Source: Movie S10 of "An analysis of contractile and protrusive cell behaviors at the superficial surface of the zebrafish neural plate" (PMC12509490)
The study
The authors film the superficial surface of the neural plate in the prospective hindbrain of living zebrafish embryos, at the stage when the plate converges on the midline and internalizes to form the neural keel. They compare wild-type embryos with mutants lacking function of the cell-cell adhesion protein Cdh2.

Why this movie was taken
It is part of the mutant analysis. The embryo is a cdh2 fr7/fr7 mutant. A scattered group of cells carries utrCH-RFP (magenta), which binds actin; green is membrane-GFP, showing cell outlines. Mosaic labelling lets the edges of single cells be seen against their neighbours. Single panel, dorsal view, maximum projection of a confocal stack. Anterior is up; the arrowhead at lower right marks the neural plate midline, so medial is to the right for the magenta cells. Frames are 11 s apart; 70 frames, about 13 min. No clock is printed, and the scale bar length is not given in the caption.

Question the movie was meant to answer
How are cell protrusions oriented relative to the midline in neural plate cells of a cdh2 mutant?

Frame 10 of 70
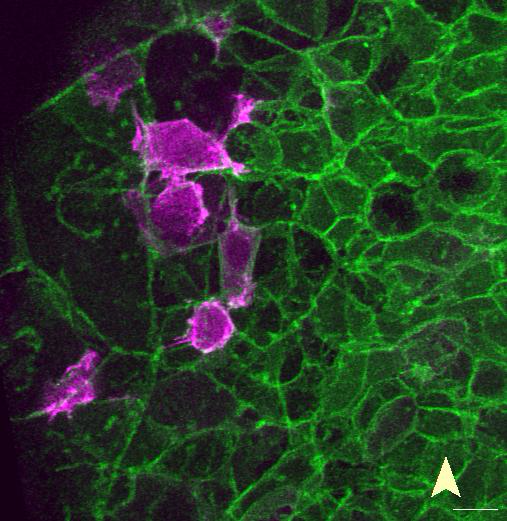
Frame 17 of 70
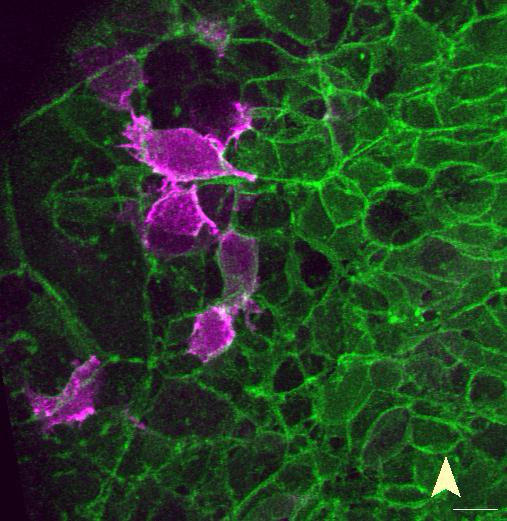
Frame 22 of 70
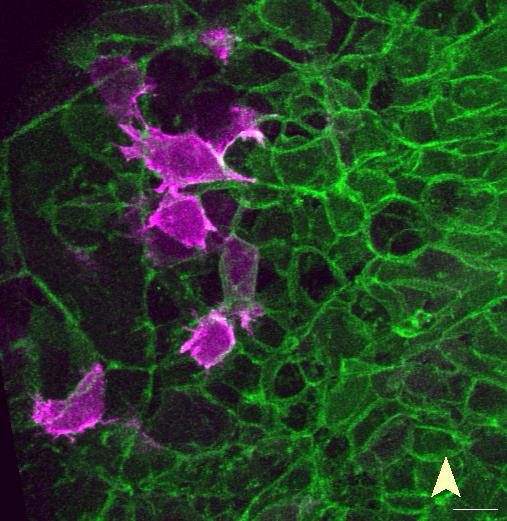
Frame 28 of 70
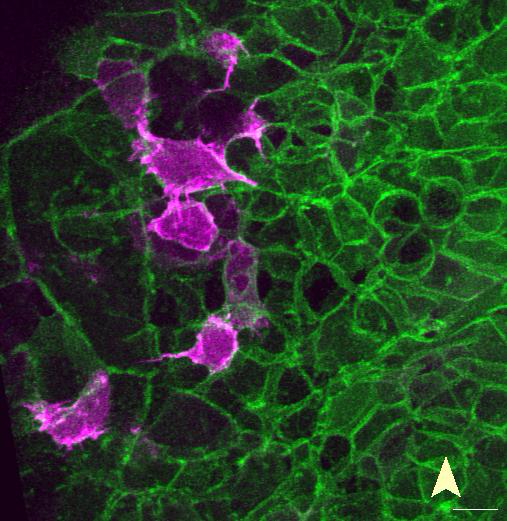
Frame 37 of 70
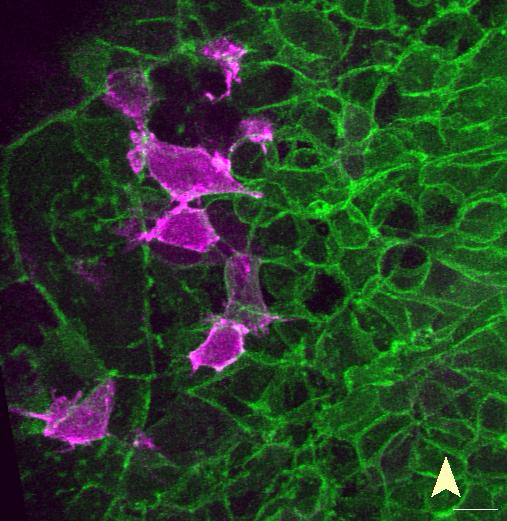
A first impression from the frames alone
One mutant cell repeats lateral protrusion at roughly regular intervals, then stops once a long medial process appears beside it. Seen: the cell extends fine lateral processes around frames 10-14, a long lateral process around frames 26-32 and a lateral taper around frames 46-50. Each is followed by collapse to a blunt or ruffled edge. Successive peaks are about 17-20 frames apart, roughly 3-4 min. From about frame 54, while a long process grows medially beside the cell, the lateral edge stays mostly smooth. Known: actin excitability and actomyosin pulses can produce repeated protrusion and retraction. Inference: this cell may carry an oscillator whose back-to-front competition is resolved late, so loss of Cdh2 could leave polarity unstable in time instead of absent. Three peaks in one cell do not prove a rhythm.

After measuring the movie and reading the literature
No rhythm found in mutant cell's backward protrusions
In a zebrafish embryo lacking the adhesion protein Cdh2, one neural plate cell repeatedly reaches away from the midline, but no rhythm could be measured in 13 minutes and the reaching outlasts the growth of a long forward process beside it by about a minute and a half.

The deciding test was not possible here: interval statistics over many isolated mutant and wild-type cells. What follows concerns one focal cell in one mutant embryo.

Wild-type neural plate cells send actin-rich protrusions mainly towards the midline, and embryos lacking Cdh2 lose this bias. The first reader proposed that one mutant cell protrudes laterally in a regular rhythm that ends when a long medial process appears.

The lateral processes are real. They peak near frames 11, 28-31 and 50, reaching 29, 42 and 25 px, and shorten each time. Stage drift does not create them.

They are not one repeated act. Measured against the overlying EVL border, the tip truly advances in two of three events, by 17 and 33 px. In the third the tip moves 8 px laterally while the body moves 12 px medially, so it is mostly a trailing tail.

No rhythm was detected. Four events have intervals of 17, 22 and 8 frames. Autocorrelation was 0.09 (p = 0.43), and not significant at four thresholds. The test detected simulated irregular pulse trains with power of 0.59-0.99, weakest for a jittered rhythm that stops at frame 54. A weak rhythm is therefore not excluded, and the loosest threshold does peak at the claimed 17 frames (p = 0.12). The one other measurable cell gave p = 0.82.

The stop is mistimed. At frames 53-60, beside the medial process, the cell makes two lateral horns and a broad lamella. This is the smallest of the four peaks. Afterwards the edge does become quiet: 0 of 9 frames exceed 15 px in frames 62-70, against 58% in frames 9-53. Nine frames in one cell cannot separate a change of polarity from an ordinary pause; the edge was also quiet at frames 1-6. Most of the late medial process probably belongs to the dim neighbour, because reach at the bright threshold falls at frame 55 while the dim process grows; the projection cannot settle this. Lateral reach did not anticorrelate with medial reach (r = 0.00 to -0.08), though protrusion length was weakly negative (-0.15 to -0.29).

Controls are thin: the wild-type mosaic lateral edge is visible for about two minutes, and S9 has no mosaic label. By eye, all four mutant cells viewed closely protrude off-axis.

The paper reports lost medial bias, plots it in Fig 6M and shows this cell's lateral processes in Fig 6L. Its time plots concern cell area, not protrusions. The observation is the reported phenotype in one cell; the cause and mechanism are untested.

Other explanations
1. Oscillator with late front-back competition (first reader). For: three spaced events; lag-17 maximum at one threshold; late quiet edge; lateral protrusion length is weakly negative against medial reach (r = -0.15 to -0.29, frame 67 leak removed). Against: rhythm test not significant at any of 4 thresholds; event 3 is mostly a tail; the frame 53-60 lamella coexists with the medial process; lateral tip reach does not anticorrelate with medial reach (r = 0.00 to -0.08); at frames 46-52 the cell has a medial fan and lateral taper together. About 8%.
2. Late quieting as the cell polarizes, without any oscillator. For: lateral length mean 18.6 px in frames 9-53, 14.5 in 54-61 and 9.9 in 62-70. Against: the cell is equally quiet at frames 1-6 and 14-18, and it is one cell over nine frames. About 7%; cannot be separated from chance.
3. Lateral processes driven by the paper's surface-area oscillation (2-3 min for most cells). For: similar time scale; crude core area correlates at r about 0.38 at a 4-6 frame lag. Against: core area is contaminated by protrusions and the lag was chosen afterwards; untested without myosin. About 8%, and it could coexist.
4. Drift or focus artefact. Against: length is cell-centred and the first retraction precedes the fast drift. About 2%.
Separate question, whose medial process is it? The dim upper neighbour has a medial spike from about frame 33. Reach at the bright threshold falls from 66-71 px (frames 52-54) to 35 (frame 55) while reach at the dim threshold grows to 106 by frame 62. About 70% that most of the late process is the neighbour's; the projection cannot settle it.

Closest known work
Nearest: PMC12509490 (opened; source). Same embryo and same cell; reports lost medial bias pooled over 25 cells. Left as new: only a description of the event sequence in 1 cell, with no rhythm established.
PMC2913244 (opened, selected passages): in Xenopus neural crest, N-cadherin at contacts inhibits protrusion and Rac1 and promotes them at the free edge; different tissue and species.
PMC7588466 (opened, selected passages): reduced E-cadherin makes successive blebs of zebrafish germ cells less focused, measured as angles between consecutive protrusions; the closest temporal analysis, but different cadherin, cell and protrusion type.
PMC7380942 (opened, selected passages): Rho/Rac oscillations with protrusion-retraction cycles at the front and waves reaching the rear in cultured cancer cells; precedent for an oscillator.
PMC6372647 (opened, selected passages): earlier cdh2 neural plate study citing reduced protrusive behaviour; no protrusion timing in the passages searched.

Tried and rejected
The first contour segmentation merged the cell with its neighbour in single frames (frame 16) and was replaced by a body-core method limited to the lateral sector. A leak at frame 67 was replaced by the previous frame's value (thresholds 100, 120) or removed from correlations. The first positive control, a pure sine wave (0.41-0.58), was too easy; irregular pulse trains replaced it and lowered the power to 0.59-0.99. The two upper labelled cells and the wild-type cells merged with neighbours in the script and are judged by eye only. Whole-image registration to frame 1 lost lock after frame 42. Area-protrusion coupling is too contaminated to claim.

